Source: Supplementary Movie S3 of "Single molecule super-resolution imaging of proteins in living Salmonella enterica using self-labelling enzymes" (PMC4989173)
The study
The authors fuse bacterial proteins to the self-labelling enzymes HaloTag or SNAP-tag, label them with cell-permeable dyes, and localise and track single molecules in Salmonella.

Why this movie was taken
It is one of four tracking movies, each of a different HaloTag fusion. Here the fusion is to FliN, a component of the cytoplasmic C-ring of the flagellar basal body. Living bacteria on agarose were labelled with a TMR dye ligand and imaged by TIRF microscopy with a 561 nm laser. Grey/white signal is TMR fluorescence; coloured lines are computed trajectories, each in a different colour. Single panel. The methods give 500 frames, 31 ms exposure and 67 ms cycle time (about 15 frames per second); this file has 393 frames and its printed clock runs from 00:00 to 00:15, probably min:s, which does not match that rate exactly. The scale bar length is not printed; the matching figure uses 1 µm, but it is unsure that this applies here.

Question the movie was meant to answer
Where do labelled FliN molecules appear in the cell, and how do they move over time?

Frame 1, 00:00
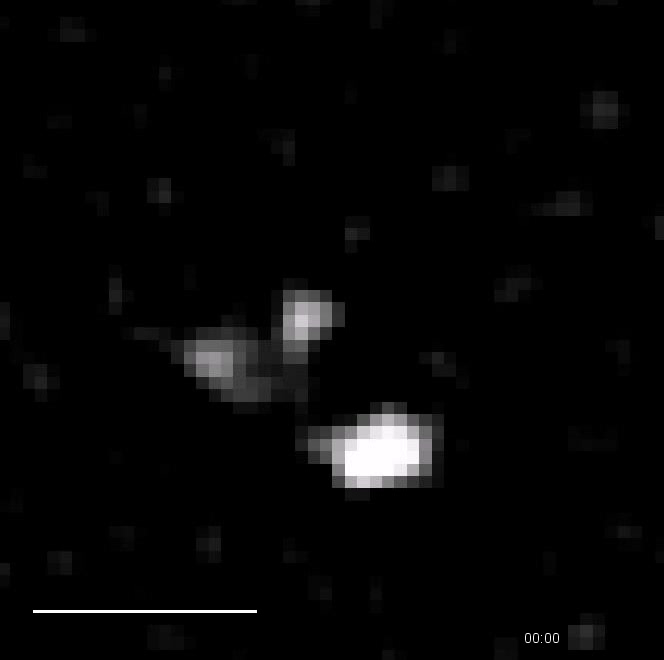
FliN sits at the cytoplasmic base of the flagellar motor, where with FliM and FliG it builds the C-ring. In *Salmonella*, other work puts more than a hundred FliN copies in each ring, roughly 45 nm across. The ring receives torque from the stator units through FliG, switches rotation direction when phosphorylated CheY binds FliM and FliN, and helps bring export substrates to the flagellar secretion apparatus through FliH (PMC6700473). Flagella are scattered over the cell body, so assembled motors should appear as separate, anchored foci, each ring being too small to resolve. Free FliN, or small FliM–FliN complexes, should instead roam the cytoplasm, and in *E. coli* FliN in the ring exchanges with such a pool (PMC4161238). Tracking tests which of these states the labelled molecules occupy.

At the start, FliN-HaloTag is concentrated in three places: one saturated, broad focus and two much weaker ones, less than a scale bar apart and probably in one cell, though no outline is visible. The strong focus could be labelled FliN in one C-ring, overlapping mobile copies or an aggregate; because it is saturated, its brightness does not tell how many FliN it holds. The weaker foci could be sparsely labelled rings or a few molecules, and faint signal between them may be mobile FliN. No trajectories are drawn yet, so mobility is still unknown.

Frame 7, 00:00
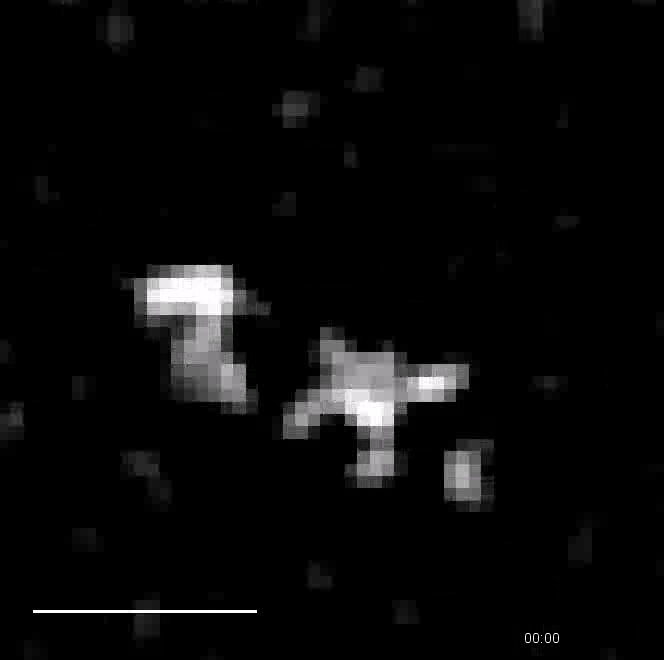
Much of the labelled FliN here is mobile: the bright patches merge, split and shift by a good fraction of the scale bar from one exposure to the next, all before the clock reaches one second. Rings turning in place or slowly exchanging subunits would not rearrange like this. Fast Brownian diffusion of free FliN or small FliM–FliN complexes probably would, with movement during each exposure and overlapping molecules giving the elongated, branched shapes. The open loop that briefly forms is far too large to be a C-ring.

The strong signal stays within an elongated zone about the size of one bacterium if the bar is 1 µm, so the envelope probably confines this pool. The initial strong focus fades and brightens repeatedly, which weakens my reading of a heavily labelled C-ring. Some signal nevertheless recurs near that site, so a sparsely labelled, anchored motor there, with mobile FliN passing over it, remains possible. No trajectories are drawn yet to test this.

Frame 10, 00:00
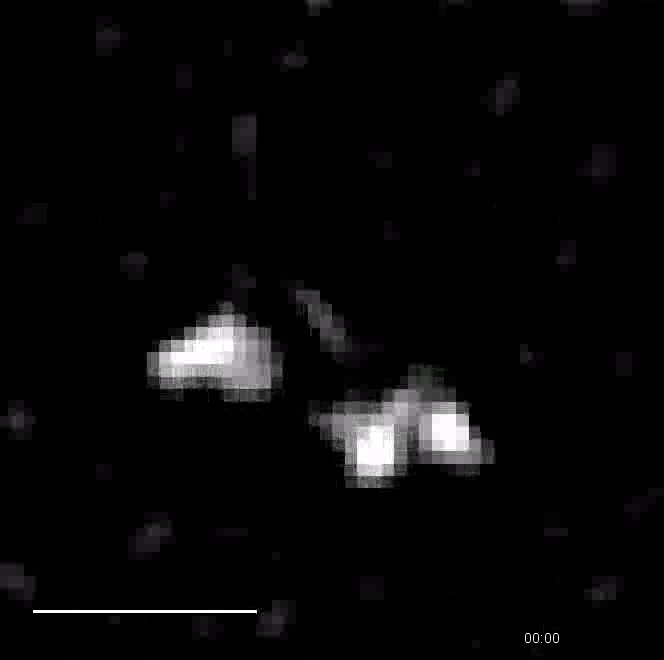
Part of the FliN pool now looks held in place, while other FliN still seems to move around it. The branched signal resolves into compact foci, and two of these, the strong one at the far end of the zone and a central one at the site of the first strong focus, stay within about 0.15 bar over three successive exposures. If the bar is 1 µm, a small cytoplasmic protein would usually travel farther between exposures and blur within each one, so these FliN molecules may be bound at the membrane, plausibly in C-rings or rings being assembled. The far-end focus changes shape from round to elongated, which makes the central one the better candidate. A slow aggregate would look similar.

The third focus, at the nearer end, almost disappears for one exposure, then a bright one appears about a fifth of a bar from its first position, which fits a different or mobile FliN better than one anchored motor. Faint patches and streaks between the foci come and go within single exposures and may be diffusing FliN, although some are near background level. A mixed bound and mobile population fits best. Trajectories are still absent.

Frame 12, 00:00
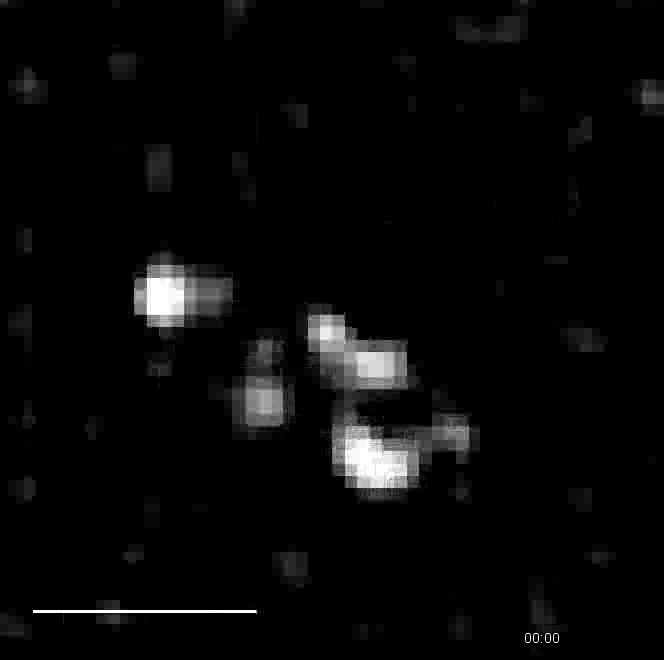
Labelled FliN is redistributing within the cell again, and only one site now looks a good candidate for a bound molecule. The lower central focus keeps returning to within about a fifth of a scale bar, although it changes shape and merges with the signal beside it along the way. FliN anchored in a C-ring, with mobile copies overlapping it, would probably do this. The bright far-end signal, which had looked possibly held, now lies about 0.3 bar from its position one exposure earlier, so a stable ring there looks unlikely; the earlier pause was probably brief or a coincidence of several molecules.

At the nearer end, only a faint spot remains close to the earlier focus, through dye blinking or departure of FliN. Separate spots also appear between the sites, first as faint bridges and then as compact foci. FliN diffusing through the cytoplasm or transiently held near the membrane, or different molecules entering the TIRF layer, would fit. Without trajectories, I cannot link these spots into individual paths.

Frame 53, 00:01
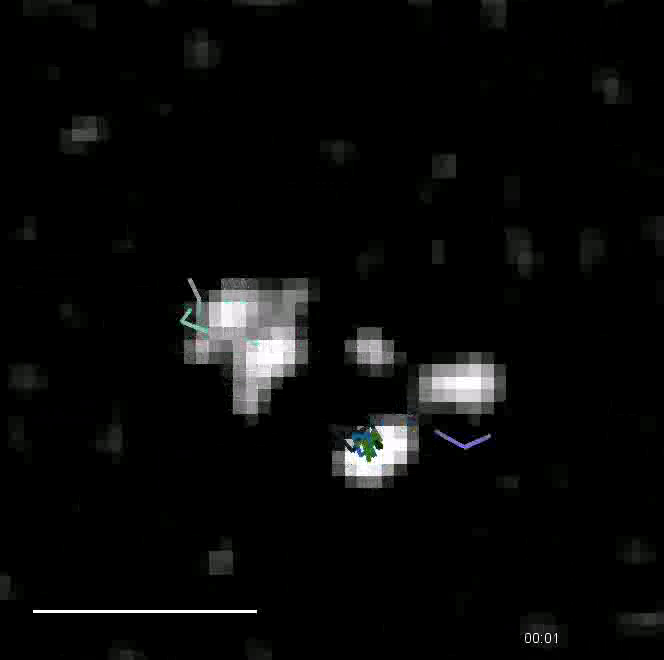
One FliN population now looks anchored while another moves freely around it. With trajectories drawn, the lower central focus carries a tight knot of at least three successive tracks, all within roughly a fifth of a scale bar (about 0.2 µm if the bar is 1 µm), and signal stays at the site through the interval, dimming only briefly. Its position does not drift, even over half a second. Diffusing FliN should have left, so the molecule or molecules here are probably bound in a C-ring at a membrane-fixed motor. The knot is wider than a ring, plausibly from localisation error and overlapping mobile copies. The separate tracks could be different FliN subunits or one molecule whose track was broken; an immobile aggregate is not excluded.

Elsewhere, FliN signal keeps forming and dissolving patches and arcs, with only short tracks of a few steps near the two ends of the signal zone. One such track outlasts the signal beneath it, so a drawn line does not mean FliN remains there. Fast FliN is probably underrepresented, because smeared, overlapping molecules are hard to link.

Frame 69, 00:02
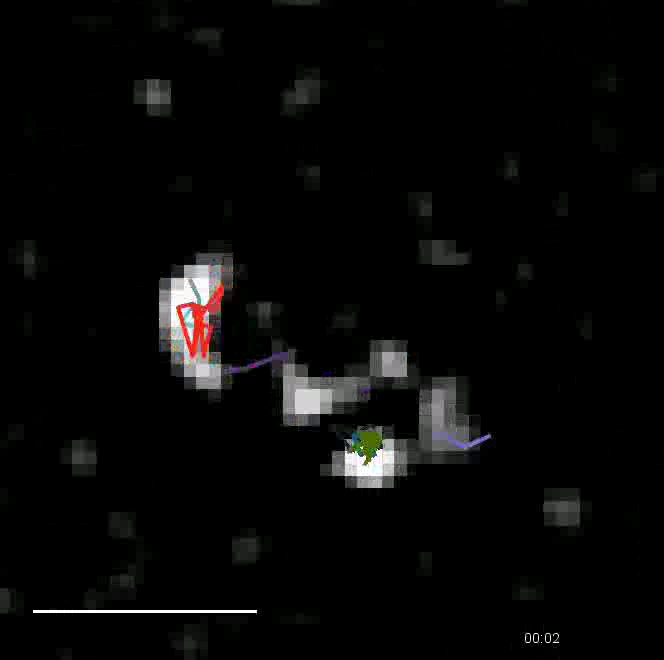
Two kinds of FliN motion now stand side by side. At the central site, the latest track thickens without spreading, and the signal persists beneath it for about another 0.6 s on the printed clock, even as neighbouring patches merge with it and separate. This strengthens the case for FliN held at a membrane-fixed motor, though a static aggregate would behave alike.

Toward the opposite end of the signal zone, a new track swings back and forth in steps up to about a quarter-bar, staying within an area roughly a third of a bar long. The signal there also shifts, dims and stretches, so FliN is moving rather than fixed. It could be free FliN or FliM–FliN confined by a cell pole, or transiently held near the membrane. The tracker could also be linking different molecules, making the apparent confinement misleading.

Between these sites, FliN patches appear and vanish too quickly for long tracks: one new track there ends after a few long steps.

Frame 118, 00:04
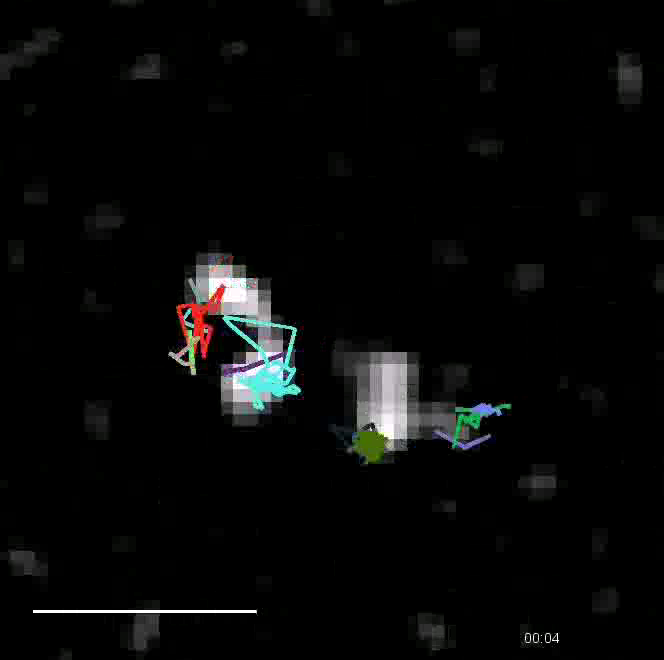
The FliN held at the central site loses its signal abruptly at the end of this interval, while another FliN passes from fast movement to a brief, looser hold. The central signal stays at the tight knot, varying in brightness, then falls to background within about two exposures; the stretched patch left beside it is probably a mobile neighbour. Such an abrupt loss fits one or very few dyes bleaching or blinking, so the successive tracks there may be one labelled FliN. It had been tracked in place for about 4 s. Release is possible, but in *E. coli* FliN in motors exchanges over about 45–90 s (PMC4161238), which makes bleaching likelier.

Between the central site and the far end, a new track opens with steps of up to a third of a bar, then packs into a knot a little over a quarter-bar wide, with bright signal beneath it for about a second. Free FliN or FliM–FliN binding a motor or assembling ring could do this, although both ends of the early steps are bright at once, so the tracker may have jumped between molecules. The hold then ends: signal leaves this site and returns only intermittently, through departure, blinking or other molecules arriving. At the nearer end, FliN gives only brief tracks, and its signal fades, returns and fades again.

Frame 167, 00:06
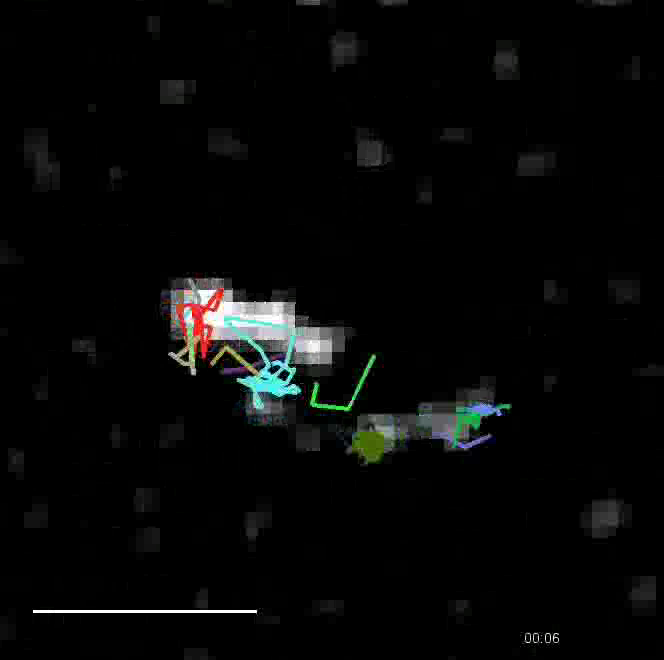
FliN now visits both former holding sites only briefly, while mobile FliN keeps crossing the cell. At the central site, signal flashes back in single exposures, once squarely on the knot and otherwise mostly beside it, and the knot does not grow. The dye there has probably bleached, with the FliN perhaps still in its ring; the flashes may be blinking or mobile FliN passing over. Release cannot be excluded.

At the looser site, bright patches also return for an exposure or two, merge with neighbours and leave, without extending its track. I read that earlier event as transient holding or a linking error rather than lasting assembly into a ring. One new short track leads from the far end toward this site and stops.

Another new track, between the two sites, makes just three steps, the longest about 0.3 bar, as expected for free FliN or FliM–FliN. FliN signal recurs at the far end, sometimes as patches stretching toward mid-cell, probably from movement or overlapping molecules. Arcs and bands of signal also link mid-cell with the nearer end for single exposures, and at the nearer end FliN returns strongly several times, then fades again.

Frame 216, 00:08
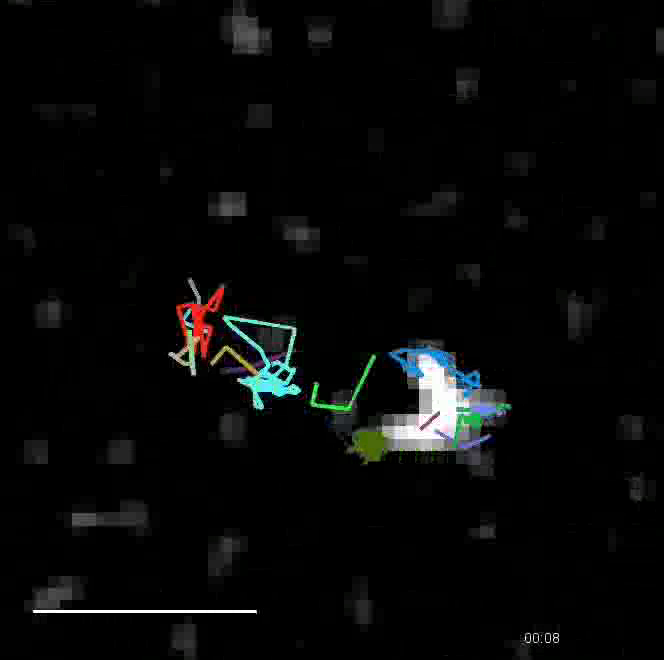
A labelled FliN now appears to move slowly along the cell's flank, from mid-cell toward the nearer end. A bright focus first pauses on the mid-cell flank, then its new track advances mostly in short steps, with pauses and reversals, covering about 0.4 bar in roughly a second while signal stays near its leading end. Freely diffusing FliN would usually disperse faster than this, so the molecule may be in a larger complex or loosely associated with the membrane, though the tracker could have joined several molecules. The track then stops near the end, and a bright focus is next seen back on the mid-cell flank, too far away for the slow motion just seen and so probably another FliN.

FliN also returns beside the central knot for single exposures, without adding any track there; this shows neither new capture nor subunit exchange in a C-ring. Signal near the looser site brightens early, but its track does not grow and the signal disperses, which fits transient occupancy. By the end, the far end is dark and signal forms a curved band between the central site and the nearer end, probably overlapping mobile FliN; only a single-step track lies within it.

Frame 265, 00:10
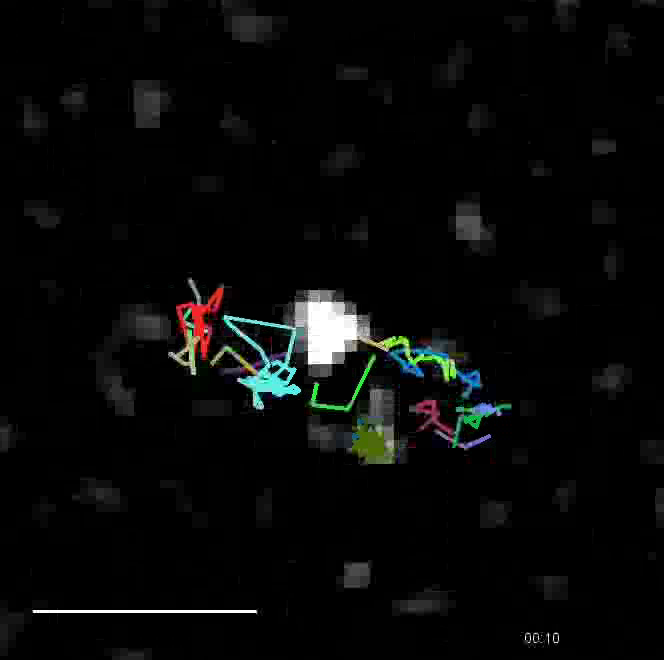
Labelled FliN now wanders slowly along the cell's flank. Early on, a bright focus appears on the mid-cell flank and shifts out toward the nearer end, although merging signal leaves its identity uncertain. From there a compact focus comes back toward mid-cell by about 0.6 bar in roughly a second, and its new track follows it in short steps for about a third of a bar, largely overlapping the earlier flank track. Slow diffusion of a FliN-containing complex close to the curved envelope could do this. The steady return need not mean active transport, because a short random walk can look directed, and the outward shift before it argues the same way. The track then breaks near a brief new one, leaving the bright mid-cell focus ahead of both, so several molecules may be involved.

The single-step track noted earlier becomes a short cluster of steps, then stops. At the central site, FliN again appears only briefly, once squarely over the knot for a single exposure, and weak signal at the end does not extend it, so renewed binding there is unsupported. Far-end signal comes and goes without new long tracks, consistent with mobile FliN or blinking.

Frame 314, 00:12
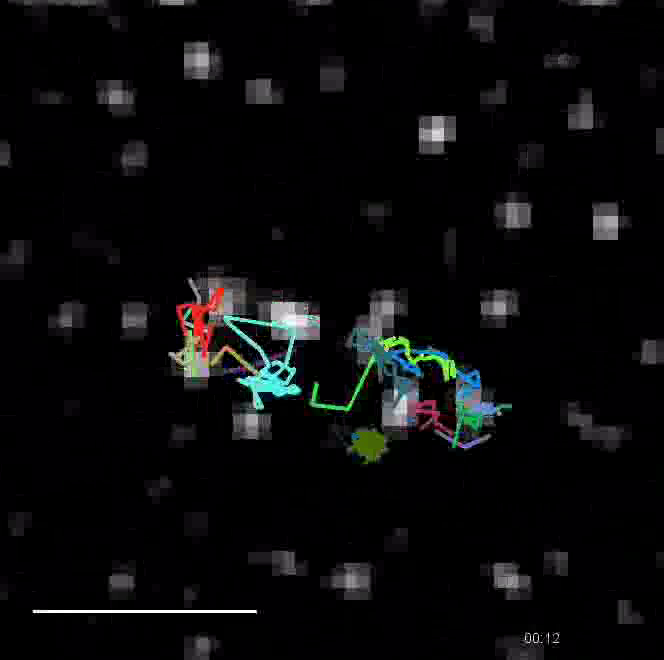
The slow FliN focus that had returned to mid-cell now turns again, supporting a random walk rather than directed transport. Its new track wanders near the flank, then crosses about half of the cell's width in short steps and partly comes back. The focus shifts about 0.45 bar in roughly 0.7 s, staying bright and compact. Since it left the nearer end, its mean squared displacement has grown in proportion to time, as in plain diffusion, at roughly 0.03 bar² per second by the printed clock. A FliN-containing complex diffusing slowly near the membrane could move this way, perhaps before docking at a motor, though labelled clusters or linking between molecules remain possible. Its signal then vanishes from one exposure to the next, most likely by bleaching, though blinking or leaving the TIRF layer is possible.

FliN signal next spreads over the looser site, then appears as separate patches nearer mid-cell and the nearer end. It adds no obvious long track, as expected for fast or overlapping molecules. The central knot gains no steps and is mostly dark, so bound FliN there is either unlabelled, bleached or gone. By the end, the brightest patches in the cell still stand above the spots outside it, usually less than twofold to about twofold, so fewer active dyes probably remain and only the stronger patches can be read as FliN.

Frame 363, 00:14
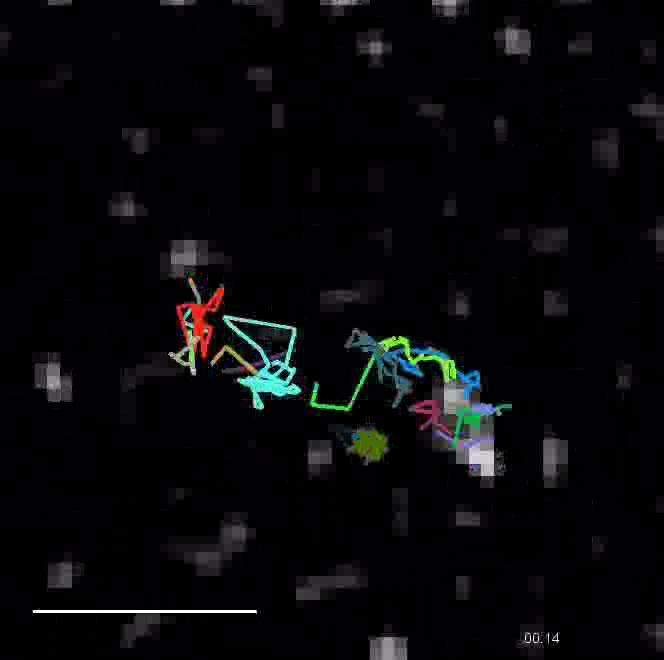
The remaining labelled FliN appears only briefly at any site, with no sign of new stable binding to a motor. Strong bursts come up at the far end and near the nearer end, sometimes in the same exposure, then at mid-cell and at the looser site, each lasting only an exposure or a few. Signal finally returns at the nearer end as two weak foci. Mobile FliN or FliM–FliN crossing the thin TIRF layer would do this, as would different dyes blinking. The bursts are too far apart and too short for the tracker: no obvious new track is drawn and existing ones do not grow, so they cannot be joined into one molecule's journey.

The strongest bursts stand well above the spots outside the cell, so active dye remains, but they become less frequent toward the end. The weakest patches are no brighter than background. At the central site, signal only skirts the knot, so FliN rebinding there remains unsupported. An unlabelled or bleached C-ring could still be present.

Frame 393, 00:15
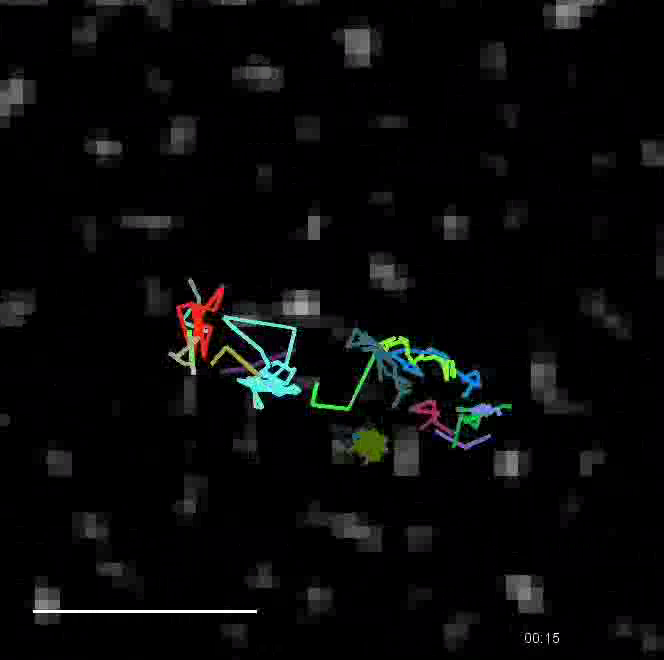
Labelled FliN seems to make one last fast crossing of the cell and then falls to the level of background, so the movie ends without any visible new binding to a motor. A bright burst at the nearer end is followed, exposure by exposure, by a focus at mid-cell, one near the looser site and one beside the far-end track, covering about 0.9 bar in four exposures with steps of up to about half a bar. This is far faster than the slow flank focus and fits a freely diffusing FliN or small FliM–FliN complex, although different dyes blinking in turn could mimic it. Weaker signal shows near the looser site for one more exposure, then no persistent FliN signal returns, as expected if the last active dye bleached. No track records the crossing.

For the last second, patches inside the cell are no brighter than spots outside it, so I would not read them as FliN.

The finished tracks still show contrasting behaviour: one tight knot, probably motor-bound FliN, and looser or wandering paths from a mobile pool. The tracks record where dyes could be followed, so fast FliN is probably undercounted, and their sudden ends do not show C-ring disassembly.

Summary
FliN belongs to the flagellar C-ring, which other work shows takes part in torque transmission, direction switching and substrate export. Subunits can be anchored in a ring or belong to a mobile pool. At 00:00, labelled FliN formed several foci that rearranged quickly within a zone about 1.6–1.9 bar long and 0.7–0.8 bar wide, probably one cell. From 00:00 to about 00:04, FliN at one site stayed in a tight knot roughly 0.15–0.2 bar wide, with no growth in displacement over time, probably bound at a motor. Other FliN moved around it. From about 00:03 to 00:04, one track went from long steps to a looser knot that lasted about a second. Later at 00:04, the central signal dropped within about two exposures and returned only in flashes, which fits bleaching of one or very few dyes. From about 00:06 to 00:11, FliN-containing foci wandered slowly along the cell's flank in both directions, and the last vanished between two exposures. After that, FliN appeared only in brief bursts, ending at 00:14 with an apparent crossing of the cell in four exposures. By 00:15 spots in the cell were no brighter than background. No ring assembly or disassembly was seen directly.

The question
The movie answers partly. Labelled FliN appears at several places within what is probably one cell and shows three kinds of behaviour: confinement at one site, slow wandering along the flank, and fast movement across the cell. The frames from 00:00 to 00:04 best show confinement, those from 00:09 to 00:11 slow movement, and those at 00:00 and 00:14 fast movement. The tight knot fits motor-bound FliN, but without a second motor marker a static aggregate remains possible. There is no cell outline, the bar length is uncertain, and the printed clock does not match the stated frame rate. Overlapping or blinking molecules can break or wrongly join tracks. Spots outside the cell also look brighter late than early, so display contrast may have been raised as label was lost. The movie therefore cannot give reliable bound fractions, diffusion rates or exchange times, and fast FliN is probably undercounted.

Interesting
First, one FliN focus moved slowly along the flank at 00:09–00:11, with mean squared displacement rising in proportion to time at roughly 0.03 bar² per second by the printed clock. It could be a FliM–FliN or larger complex loosely held near the membrane before docking. Confidence is moderate that the motion is slow and random, low for its cause. Sparser labelling, two-colour tracking with FliM, and comparison with a *fliF* or *fliG* mutant would test this.

Second, the central signal, followed for about 4 s, was lost abruptly. Its three or more tracks may be one labelled FliN in a sparsely labelled ring. Since FliN in *E. coli* motors exchanges over about 45–90 s (PMC4161238), bleaching is likelier than release. Confidence is moderate. Counting bleaching steps without saturation, or lowering laser power to see whether dwell lengthens, would test this. The looser, one-second hold could be transient docking, but confidence is low, since the tracker may have jumped between molecules.

Third, only one site held FliN tightly, near the edge of the tracked zone, although *Salmonella* usually has several flagella. Other motors may be unlabelled, outside the TIRF layer or absent. Confidence is moderate for the single site, low for the cause. Hook staining with 3D imaging would show how many motors carry labelled FliN.

